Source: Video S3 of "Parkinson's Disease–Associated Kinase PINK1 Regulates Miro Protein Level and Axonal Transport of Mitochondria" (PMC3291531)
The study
The authors work on PINK1, a kinase linked to familial Parkinson's disease, and Miro, a mitochondrial outer membrane GTPase of the transport machinery. Using Drosophila and cultured mammalian cells, they test whether and how PINK1 and Miro are related. One part films mitochondria in motor axons of live, anaesthetised third-instar larvae of different genotypes.

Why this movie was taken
It is the PINK1 knockdown (PINK1-RNAi) example in a set that also includes wild type. Mitochondria are labelled with mitoGFP (green), expressed in motor neurons with OK6-Gal4. Single panel: a segmental nerve lies horizontally, close to the ventral ganglion, which is towards the right; leftward is anterograde (away from the cell bodies), rightward is retrograde. Just before filming, a central stretch of about 61.5 µm was photobleached so that labelled mitochondria entering it can be followed. One frame every 2 s for 300 s; field about 98 µm wide; scale bar 10 µm.

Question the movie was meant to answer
With PINK1 knocked down, how do axonal mitochondria move in each direction (number and speed), and how long are they?

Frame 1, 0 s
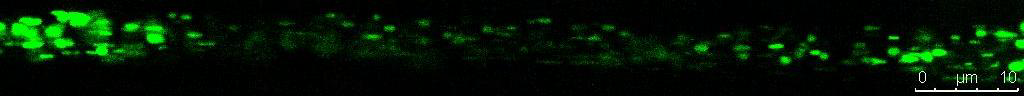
These are bundled motor axons of a segmental nerve, just outside the ventral ganglion, with mitoGFP marking the matrix of motor neuron mitochondria. The axons depend on long-range transport: cell bodies supply mitochondria to distant synapses, and organelles also return. From other work, Miro on the outer membrane, with the adaptor Milton, couples mitochondria to kinesin-1 for anterograde runs along microtubules and also supports dynein-driven return, while many mitochondria stay docked. PINK1 is knocked down here; if it normally restrains Miro, more mitochondria should move, whereas if it supports transport, fewer should.

The bleach has erased the signal of most resident mitochondria but should leave the organelles in place, so the central stretch is a dim haze between bright populations. Mitochondria arriving from the ganglion side will be anterograde and those from the distal side retrograde. Small puncta already lie scattered through the bleached stretch; they are either incompletely bleached residents or early entrants, and only movement will tell. Distally, mitochondria are crowded, mostly ovals or short rods about 1–2 µm long, though saturation and overlap between axons blur their true length. The ganglion-side population looks smaller and sparser. One frame cannot show which mitochondria are moving.

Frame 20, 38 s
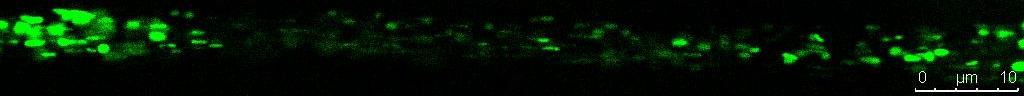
Mitochondria are moving both ways through the axons while most stay docked, so both motor directions work after PINK1 knockdown. Several short rods of about 1–2 µm leave the ganglion side. One covers about 9 µm, or roughly 0.25 µm/s, probably driven by kinesin-1. A retrograde mitochondrion already inside the bleached stretch travels about 16 µm, first at 0.7 µm/s, then near 0.2, then faster again; its motors, probably dynein, may be meeting obstacles or briefly disengaging. Thinner, dimmer mitochondria also emerge from the distal crowd toward the ganglion.

Most dim puncta in the bleached stretch hold their places, so they are probably incompletely bleached residents, and the distal crowd barely changes. Near the ganglion, two anterograde rods pass a stationary punctum and one continues beyond it, so their brief loop-like overlap does not indicate fusion. Another rod halts beside a resident; docking, pausing or overlap are all possible. Traffic looks brisk, but only comparison with wild type can show an increase.

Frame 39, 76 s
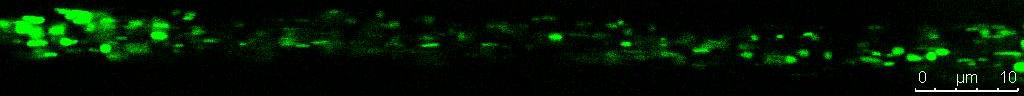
Anterograde mitochondria are now advancing from the ganglion side into the bleached axons in sustained runs, probably kinesin-driven. The brightest, about 1.5 µm long, covers about 12 µm at a nearly steady 0.3 µm/s, and a shorter one follows at much the same pace. Behind them, a rod emerges from beside a round resident, creeps, then speeds up to about 0.3 µm/s; their earlier contact was therefore overlap or a pause.

Another anterograde rod barely moves, sprints at 0.6–0.7 µm/s, then slows to about 0.1, so speed varies within one organelle as well as between organelles. Motor engagement or local obstacles could explain this. Retrograde traffic continues: a small mitochondrion near 0.8 µm/s passes the bright anterograde one without merging, probably on another track or in another axon, and a rod from the distal side travels about 10 µm at 0.3 µm/s.

Dim residents and the distal crowd stay put, so PINK1 knockdown has not mobilised the docked pool wholesale.

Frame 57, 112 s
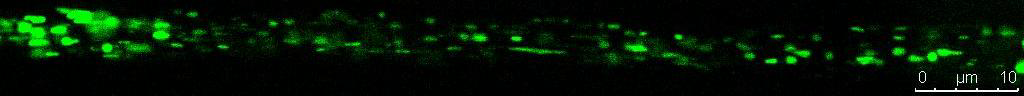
Mitochondria keep leaving the ganglion side and travelling down the axons, but each runs with its own rhythm. The bright leader has slowed to about 0.2 µm/s, while its follower halts briefly, then runs at about 0.5 µm/s and halves the gap between them. Speed therefore seems set for each organelle, probably by how many motors engage and by local obstacles.

A single rod about 2.5 µm long creeps anterogradely at only 0.1–0.15 µm/s and ends up alongside a stationary oval, so relatively long mitochondria can also move. Two shorter rods move up toward another resident at about 0.3 µm/s.

Retrograde transport persists: a thin, dim mitochondrion in the distal half covers about 8 µm at a steady 0.27 µm/s, consistent with dynein. A thin profile about 5 µm long appears midway at 112 s where shorter rods were moving; end-to-end overlap is as likely as one long organelle, so it does not show fusion. The distal crowd remains docked.

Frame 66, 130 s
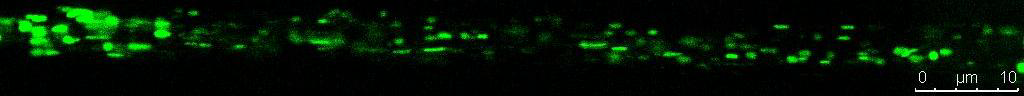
The long thin profile seen at 112 s has resolved into shorter mitochondria: by 116 s two separate rods occupy that track. This strengthens the overlap reading over one long organelle or stable fusion. Both then run anterogradely, the leading rod at about 1 µm/s until it meets a slower, retrogradely moving rod at 120 s, and the trailing one behind it at about 0.8 µm/s. They are far faster than their neighbours but within kinesin's range. The trailing rod runs into the same place, making another long profile at 128 s, and two rods reappear at 130 s, though which is which can no longer be told. Counting such moments as single organelles would overestimate mitochondrial length in this knockdown.

The bright leader creeps on at 0.2 µm/s and passes over a dim resident, which reappears behind it in place, probably docked or in a neighbouring axon. Its follower stalls, then moves unevenly.

Nearer the ganglion, two rods advance more steadily, at about 0.4 and 0.3 µm/s, so supply continues. Retrograde rods leave the distal side more slowly, at 0.1–0.2 µm/s, some stepwise; the docked crowd stays put.

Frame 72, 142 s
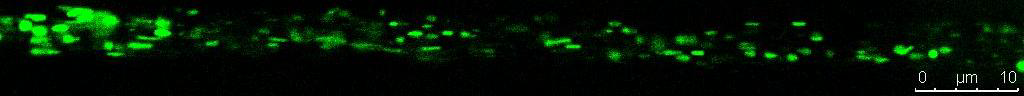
Anterograde supply continues in sustained runs, and faster mitochondria are closing on slower ones. Midway, a rod of about 2.5 µm advances at roughly 0.3 µm/s and a shorter one behind at nearly 0.4; by 142 s their ends overlap side by side, still separately outlined, so this is an approach rather than fusion. The longer rod bends slightly as it moves.

Nearer the ganglion, a rod runs at about 0.45 µm/s onto a round resident and emerges beyond it, leaving the resident in place, probably docked or in another axon. The bright leader's follower and a paused neighbour similarly merge into one profile around 136–140 s, then separate; which one moved on is unclear.

Retrograde traffic, probably dynein-driven, also persists. Small mitochondria move at about 0.3–0.4 µm/s, and a thin rod slips out through the distal crowd while its neighbours stay docked. The long profile at 132–134 s splits again, further supporting overlap.

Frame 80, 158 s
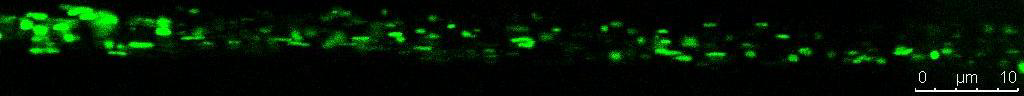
The two midway mitochondria slide alongside each other as both move anterogradely, still without signs of fusion. The shorter rod averages nearly 0.3 µm/s and the longer about 0.2, with a brief hold around 150–152 s, so the shorter draws level. They look like one mass at 156 s, but by 158 s a gap again separates their outlines.

Nearer the ganglion, anterograde supply remains brisk but uneven. One rod passes a resident and accelerates to about 0.5 µm/s; a neighbour nearly stalls, then resumes at 0.3; a small mitochondrion leaves a cluster of residents at about 0.5 µm/s. Such changes probably reflect shifting motor engagement or local obstacles.

Stationary mitochondria in the bleached stretch have roughly doubled in brightness since about 110 s and look sharper, while those nearest the ganglion have faded. These opposite, gradual changes fit a shifting plane of focus better than docking of new arrivals, fusion with labelled mitochondria or loss of organelles, so a brighter stretch does not by itself mean more influx.

Retrograde return is slower here: a thin rod leaves the distal crowd at about 0.25 µm/s, while the crowd remains docked.

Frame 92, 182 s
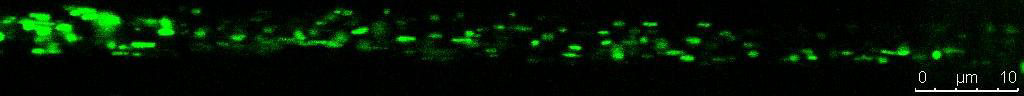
The overlapping midway pair has come apart, showing that close contact did not become lasting fusion, and it leaves a third mitochondrion behind. The longer one (about 1.9 µm) pulls ahead and the shorter (about 1.3 µm) trails. At 162–164 s the trailing rod draws away from a round mitochondrion nearly 1 µm across, which stays put until 182 s where no bright organelle stood before the pair arrived. It may have travelled within the stack and stopped, or the trailing rod may have divided; the frames do not separate these.

The leader runs at about 0.3–0.5 µm/s until it reaches a dim resident and nearly stops around 174–182 s; the follower advances in bursts. Their motors therefore appear to be engaged independently.

Anterograde traffic, probably kinesin-driven, is now a mix of running and stalling. Two rods near one edge of the nerve keep their spacing at nearly 0.25 µm/s on average, while two bright mitochondria farther out hardly move after 170 s.

Retrograde return also continues, probably by dynein. A thin rod leaving the distal crowd slows from about 0.4 to 0.1–0.2 µm/s, and a small mitochondrion at about 0.4 µm/s meets an anterograde one at 182 s, still separately outlined. The distal crowd stays docked.

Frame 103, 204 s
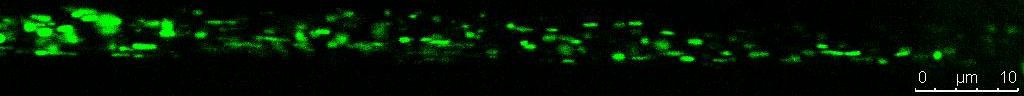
Anterograde supply continues, but neighbouring mitochondria still do not share a common pace, as expected if each carries its own set of engaged motors, probably kinesin-1. The two rods near the nerve edge no longer keep their spacing. The leader holds about 0.25 µm/s, while the trailing one moves at 0.2 until about 196 s, then jumps to nearly 0.6 and closes the gap. The leader briefly appears elongated over a dim resident, then leaves it in place.

Of the two bright mitochondria paused farther out, one resumes: it slides over a hazy resident and reaches about 0.25 µm/s after 196 s. The other lengthens after 190 s and by 202 s parts into a stationary body and a short rod that has shifted about 1 µm back toward the ganglion; overlap or division could explain this. The round mitochondrion left by the midway pair stays parked until about 194 s, then creeps anterogradely, so its stop was a pause.

Near the ganglion, a thin profile over 3 µm long travels anterogradely at 0.3–0.4 µm/s; it could be one long mitochondrion or two in tandem.

In the opposite direction, a thin rod, probably dynein-driven, moves at 0.2–0.3 µm/s onto a bright resident and is no longer distinct by 204 s. Docking, overlap or fusion could each explain this.

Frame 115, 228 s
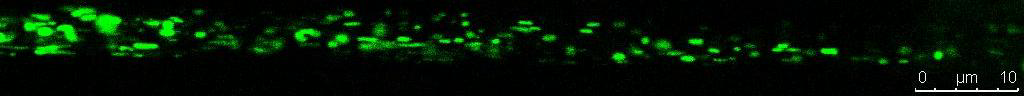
Anterograde supply continues by stop-and-go transport, and the roughly 3 µm profile seen near the ganglion at 204 s has resolved into two mitochondria by 208 s, so it was probably a tandem pair. The rear member stalls until another rod, arriving at 0.5 then 0.3 µm/s, meets it by 216 s. Their joint profile shortens to under 2 µm and moves on as one unit at about 0.3 µm/s; fusion or stacked travel could each explain this.

Midway, a rod passes a dim resident, then stalls from about 220 s; its neighbour, holding about 0.33 µm/s, overtakes it, consistent with independently engaged motors. The longer rod of the former pair, slow since about 174 s, speeds up to nearly 0.3 µm/s, crosses a bright stationary mitochondrion and emerges beyond it by 226 s. Its slow phase was therefore probably not permanent docking, although its overlap with another short rod at 206–208 s leaves identity slightly uncertain.

A thin, dim mitochondrion, probably dynein-driven, appears to run retrogradely at about 0.7 µm/s until 220 s. A horseshoe-shaped profile near the distal crowd probably reflects neighbours overlapping, while the crowd itself stays docked.

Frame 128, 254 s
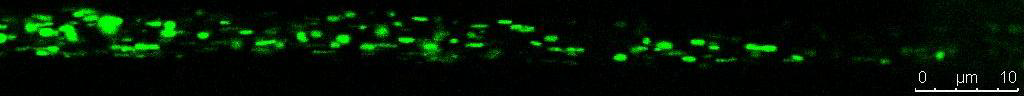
Anterograde supply remains steady and still mixes sustained runs with stalls, as expected if each mitochondrion carries its own motors, probably kinesin-1. One midway rod leaves a stalled neighbour and covers about 10 µm at nearly 0.4 µm/s, while that neighbour barely moves even as other mitochondria reach it. Near the ganglion, a small mitochondrion passes a resident and runs at 0.2–0.5 µm/s.

The compact unit seen at 228 s travels on at about 0.28 µm/s, but its profile lengthens from 1.5 to nearly 3 µm by 232 s. This favours stacked mitochondria sliding apart, although no gap appears and a stretched fused organelle remains possible. It reaches about 4 µm, overlaps a rod ahead, then shortens to about 3 µm.

The horseshoe near the distal crowd breaks into separate mitochondria by 236 s, and a short rod moves away anterogradely at about 0.2 µm/s, confirming overlap. Retrograde movement is harder to follow: a small midway mitochondrion appears to return at 0.2–0.3 µm/s. The distal crowd stays docked.

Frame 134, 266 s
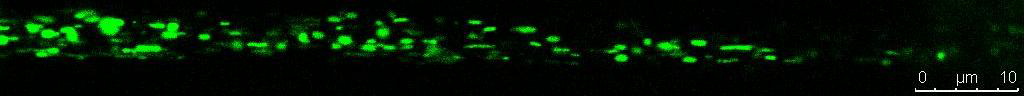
Anterograde supply continues, and the compact travelling unit near the ganglion now comes apart, which favours stacked mitochondria over one fused organelle. Its profile stretches beyond 4 µm at 258 s, then separates by 260 s into a small leader, a rod still nearly 3 µm long and a dim trailing rod. They part because the leader runs at about 0.5 µm/s and the others at about 0.3, probably under separate kinesin-1 teams.

Farther along, another profile elongates, then sends one mitochondrion ahead while a second remains in place. Beside them, a rod leaves a hazy resident and passes at a steady 0.3 µm/s; its neighbour manages only about 0.15. A 4 µm profile at 262 s likewise resolves within 2 s.

A stalled bright profile midway splits by 264 s: one part sits slightly anterograde, while a thin one appears to head retrogradely at nearly 1 µm/s, probably by dynein, though it is followed for only two frames. The distal crowd stays docked.

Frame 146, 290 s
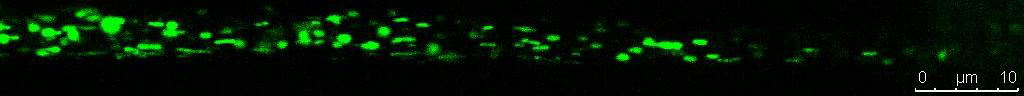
Traffic continues both ways, and one mitochondrion appears to switch direction. The dim trailing rod from the ganglion-side stack moves anterogradely until 266 s, then between 266 and 268 s turns back. It covers about 4 µm retrogradely at 0.35 µm/s and halts at a dim resident from 278 s. This suggests that one organelle can use both motor systems, probably kinesin-1 and then dynein, though a swap with an unseen neighbour is not fully excluded.

The larger rod left by that break-up keeps a length of about 2.7 µm through 278 s as its pace drops from nearly 0.3 to 0.1 µm/s and recovers. Constant length through a slowdown favours one organelle over a tandem pair, though tight stacking remains possible. It overtakes the small leader, which had stalled just beyond a stationary oval, then overlaps a distal resident, so the longer profile at 290 s is not evidence of fusion.

Beside it, a short rod pauses from 270 to 278 s, then runs at nearly 0.4 µm/s across a thin, dim resident left in place. Nearer the ganglion, another leaves its docked neighbour after 282 s at about 0.2 µm/s. The distal crowd remains docked.

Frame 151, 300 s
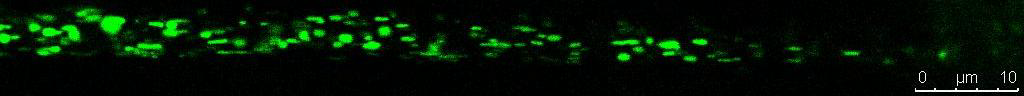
The long anterograde mitochondrion clears the round resident it had overlapped, strengthening the case that it is one organelle. It emerges at about 0.3–0.5 µm/s, slows to 0.2, and is free by 298 s, still about 2.7 µm long, while the resident stays put. A faint mid-length dip at 300 s means a tandem pair is not fully excluded.

Behind it, a short rod passes another docked oval at about 0.4 µm/s. Nearer the ganglion, the rod that left its neighbour after 282 s stalls until 296 s, then runs at 0.35–0.55 µm/s, probably as kinesin re-engages. The mitochondrion that had turned back at 266–268 s leaves its halt after 292 s and moves anterogradely again, about 1.5 µm in 8 s, ending level with a dim resident. Two switches in about 30 s suggest that its opposing motors alternate rather than one team staying in charge.

In the distal region, a thin mitochondrion about 3.3 µm long travels retrogradely at nearly 0.4 µm/s, probably by dynein, while the surrounding crowd stays docked. With PINK1 knocked down, both directions thus remain active to the end, and even relatively long mitochondria move.

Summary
Motor neurons supply distant synapses with mitochondria, which motors carry outward along axonal microtubules and also return. In other work, Miro and Milton recruit kinesin-1 to mitochondria, and loss of Miro impairs both directions (PMC4211407). At 0 s the bleached stretch held only haze and dim puncta between two labelled populations. Mitochondria moved both ways by 38 s, and by 112 s a stream from the ganglion side was well inside the stretch.

Each organelle sped up, slowed and paused on its own schedule, as expected if it carries its own motors, and one appeared to reverse twice (266–300 s). Most long profiles at 112–132 s and around 204–262 s split into shorter mitochondria, so most were probably overlaps. Retrograde mitochondria, fewer and often thin and dim, were followed to 300 s. The distal crowd stayed docked; its slow shift of about 1 µm toward the ganglion is shared by residents along the nerve, so the tissue drifted.

From about 110 s, stationary mitochondria in the bleached stretch brightened several-fold and sharpened, while those near the ganglion faded from about 80 s onward and blurred. This is most likely a shift of focus, so the bright stretch at 182–300 s reflects residents as well as arrivals.

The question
Partly answered. With PINK1 knocked down, movement into the bleached stretch is abundant and mainly anterograde. Following runs of at least 5 µm there gives about 55 anterograde and 24 retrograde, against about 36 and 1 in the companion wild-type nerve, 9 and 5 with PINK1 overexpression, and 3 and 2 with Miro knockdown. Chance linking alone gives about 6–14 per direction in the two busier nerves, dim movers are harder to see among the brighter residents of the wild-type nerve, and each genotype is one nerve, so these are rough.

Anterograde runs are mostly 0.2–0.5 µm/s, with bursts near 1 (112–120 s). Retrograde runs are mostly 0.2–0.4 µm/s, with brief ones of 0.7–0.8 and possibly nearly 1. Averaged over whole runs including slow phases, anterograde speed is about 0.24 µm/s here and 0.14 in the wild-type nerve. Most mitochondria are about 1–2 µm long; a few moving ones appear to reach 2.5–3.3 µm (142, 278–300 s). Typical anterograde movers are about 0.9 µm at half-maximum brightness in both nerves, so these two movies show no clear length difference. The comparison fits PINK1 restraining Miro-dependent transport; in other work PINK1 and Parkin promote Miro degradation (PMC4211407). It does not prove it, because Miro is not measured here.

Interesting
1. Bleached residents regained signal while ganglion-side ones faded. Fusion with labelled mitochondria or import of new mitoGFP could restore signal, and outflow could deplete the ganglion side, but smooth, opposite changes with sharpening and blurring favour focus. Moderate to high confidence. Z-stacks with a second axonal marker, in both genotypes, would separate these.

2. Retrograde mitochondria often look thinner and dimmer than anterograde ones. They could be older, smaller or depolarised organelles returning, or simply partly bleached or out of focus. Low to moderate confidence. Photoconvertible matrix label, a membrane-potential dye and single-axon labelling would test this.

3. Mitochondria repeatedly meet, travel together and separate (142–182 s, 228–260 s), and at 162–164 s a midway pair leaves a round mitochondrion behind. Many may lie in different axons, but some could be brief contacts without lasting fusion, or division. I am confident of the separations, but not that the organelles touched. Sparse single-axon labelling with photoactivated matrix GFP would distinguish overlap, contact, fusion and division; altering Marf or Drp1 would test the machinery.

4. One dim mitochondrion appears to turn retrograde at 266–268 s and anterograde again after 292 s, which would mean that opposing motors alternate on one organelle. Moderate confidence. Counting reversals per mitochondrion in each genotype would show whether PINK1 alters this switching.

